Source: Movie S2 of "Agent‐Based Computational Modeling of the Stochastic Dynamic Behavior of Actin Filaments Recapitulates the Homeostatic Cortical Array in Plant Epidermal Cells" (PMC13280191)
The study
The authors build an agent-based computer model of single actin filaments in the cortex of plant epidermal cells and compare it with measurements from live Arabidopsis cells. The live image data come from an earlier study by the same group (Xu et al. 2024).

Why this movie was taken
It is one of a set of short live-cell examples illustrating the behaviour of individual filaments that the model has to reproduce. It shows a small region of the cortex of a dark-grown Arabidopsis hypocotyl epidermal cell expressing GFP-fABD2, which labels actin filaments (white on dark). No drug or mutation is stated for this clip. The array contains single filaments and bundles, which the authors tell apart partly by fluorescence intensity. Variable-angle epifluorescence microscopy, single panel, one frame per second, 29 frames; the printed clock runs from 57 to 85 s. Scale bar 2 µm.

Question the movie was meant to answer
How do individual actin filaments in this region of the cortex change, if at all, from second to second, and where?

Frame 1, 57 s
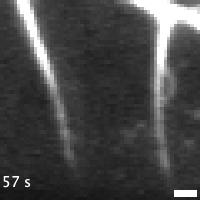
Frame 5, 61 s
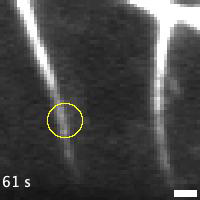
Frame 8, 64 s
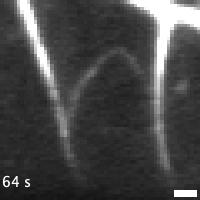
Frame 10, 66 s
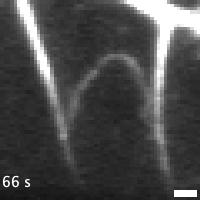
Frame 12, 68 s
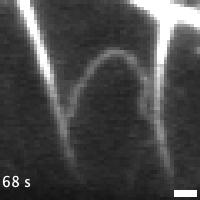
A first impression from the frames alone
The growing filament turns through an arch before visibly touching the side arm. Seen: by 63 s the far end has already turned over, and at 64 s it points down toward the side arm without clear contact. The crown then stays at nearly the same place while the filament lengthens. Established: an actin filament's persistence length in vitro is about 10 µm or more, so a bend of about 2 µm radius is not expected from thermal bending alone. Inference: the tip may follow an unlabelled guide (ER tubule, organelle edge, microtubule, membrane contour), be steered by myosin or flow, or bend around an obstacle. A model with straight growth plus thermal bending would be unlikely to produce this path.

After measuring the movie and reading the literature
Actin filament already arched before visible contact
In one plant cell, a newly appearing actin filament was already turned through a tight arch one second before any signal could be detected at the neighbouring cable, and the arch's crown then kept its place for about 18 s even after one leg was lost; what bent it was not tested.

What could not be tested comes first: there is no second label, mutant or faster imaging, so the cause of the curve is open, and the event is one of one.

A new actin filament appears from the side of the left cable and forms an arch toward the side arm on the right. The first reader said it turned before visibly touching that arm. The pixels support this on one decisive frame. At 62 s the filament is visible to about 5 µm, perhaps 7.5 µm, of its eventual path. At 63 s it is visible to 9.8 µm, past the crown and descending, while the margin of the side arm is unchanged. Signal there begins at 64 s and is strong at 65 s. A very faint touch at 63 s could be missed. Nothing lies on the straight continuation past the turn. The crown radius is about 2 µm and the tangent turns roughly 90-120°.

The second half of the movie adds a test that the reader did not use. At 75 s the left leg disappears, yet the crown keeps its place and radius for seven frames. A filament bowed by compression between its ends should have sprung open unless drag is very high. So the arch is probably attached along its length; this is inference. The path is fixed only to about one native pixel: a small kink rounds off at 68 s.

The claim that thermal bending could not produce the turn is too strong. The model's stiffness gives a persistence length of 8.9 µm, for which it is a 2.1-2.2 SD event, 2-4 per cent per filament, in a clip noticed because of its arch. A wandering tip pinned behind itself needs no guide. Fast bending within the unsampled second, or a filament sinking into the illuminated layer while it brightens 2-3 fold, also remain. A solid obstacle is less likely: another strand later crosses nearly straight under the crown.

The full pattern does not recur in the five other movies opened. S3 has a filament bent about 53°; S6 is the same event mirrored, which also prevents any reading of handedness.

The source paper prints the arch at 64 s in Figure 1B as branched nucleation and does not discuss its shape in the text read. Buckling and straightening are established in these cells; membrane-bound proteins can curve growing filaments in vitro; plant myosin XI drives curved gliding. The observation is real; steering is one of several readings. A new case of a known kind.

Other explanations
1. Thermal wandering of the growing tip, frozen by tethering behind it (about 0.2; overlaps with attachment but needs no guide). The model's bending stiffness corresponds to a persistence length of 8.9 µm (my calculation). A crown turn of 88° over 4.2 µm is then 2.2 SD (p about 0.025) and 107° over 7.1 µm 2.1 SD (p about 0.04); for 17 µm, p is 0.002-0.004. For: the clip was noticed because of its arch, so these p values overstate the surprise, and the first reader's 'not expected from thermal bending alone' is too strong. Against: low odds, smooth arc.

2. Fast buckling or myosin-driven bending between the 62 and 63 s frames, then pinning (about 0.15). For: buckling is well known in this array; 1 Hz cannot exclude it; a faint touch at 63 s could be missed. Against: no detectable signal at the side arm at 63 s, crown does not grow later, no spring-back at 75 s.

3. Ready-made curved filament settling into the illuminated layer, or label-binding lag (about 0.1). For: irregular advance of the visible end and brightening along the whole arch; added filaments could also explain the brightening. Against: left-to-right order of half-rise, near frame 6 at 3.5 µm, 8 near the crown, 10 at 10.8 µm.

4. Bending around a solid obstacle under the arch (about 0.05). Against: from frame 20 another strand crosses the same area nearly straight, unless the obstacle has left or lies at another depth.

5. Image artefact, drift or splice: rejected.

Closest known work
Nearest opened: PMC3426786, review of plant cortical actin; single filaments in Arabidopsis hypocotyl grow at 1.7 µm/s and show 'prominent buckling and straightening', citing Staiger 2009. Same cells and filament class. Left as new: one example in which the bend is present before detectable contact and is kept after loss of one leg; the passages read do not separate curvature set during growth from later buckling. The primary papers Staiger 2009 (id tried from memory, a check, not available), Cai 2014 and Xu 2024 (not found) were not read, so even this small increment may be in print.

PMC8315802 (opened): membrane-anchored curly bends single filaments, including ones growing from tethered formin, into arcs and rings under 1 µm radius. Differs: in vitro, non-plant protein, tighter radius.

PMC12867714 (opened): Chara myosin XI drives gliding filaments on paths of 18 ± 6.3 deg/µm. Arch here about 15-21 deg/µm (tangent turn over length). Differs: gliding, not growth; handedness cannot be compared because the source mirrors at least one clip.

PMC6600335 (opened): growth orientation in guard cells; passages read treat direction, not curvature.

PMC10111394 (abstract only): review of actin bending.

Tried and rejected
Drift, splice and duplicate frames (none except a 3 px field jump in frame 10). A faint arch already present in frames 1-5: none above noise. Straight growth beyond the crown: no signal. Contact before the turn: no margin signal at 63 s, with limited sensitivity for a faint tip. Handedness against chiral myosin XI: abandoned, S3 and S6 are mirror images of one clip. S6 as an independent repeat: rejected for the same reason. Solid obstacle: disfavoured by the chord strand. Growth rate from visible tip positions: too irregular and label-limited to use for mechanism.

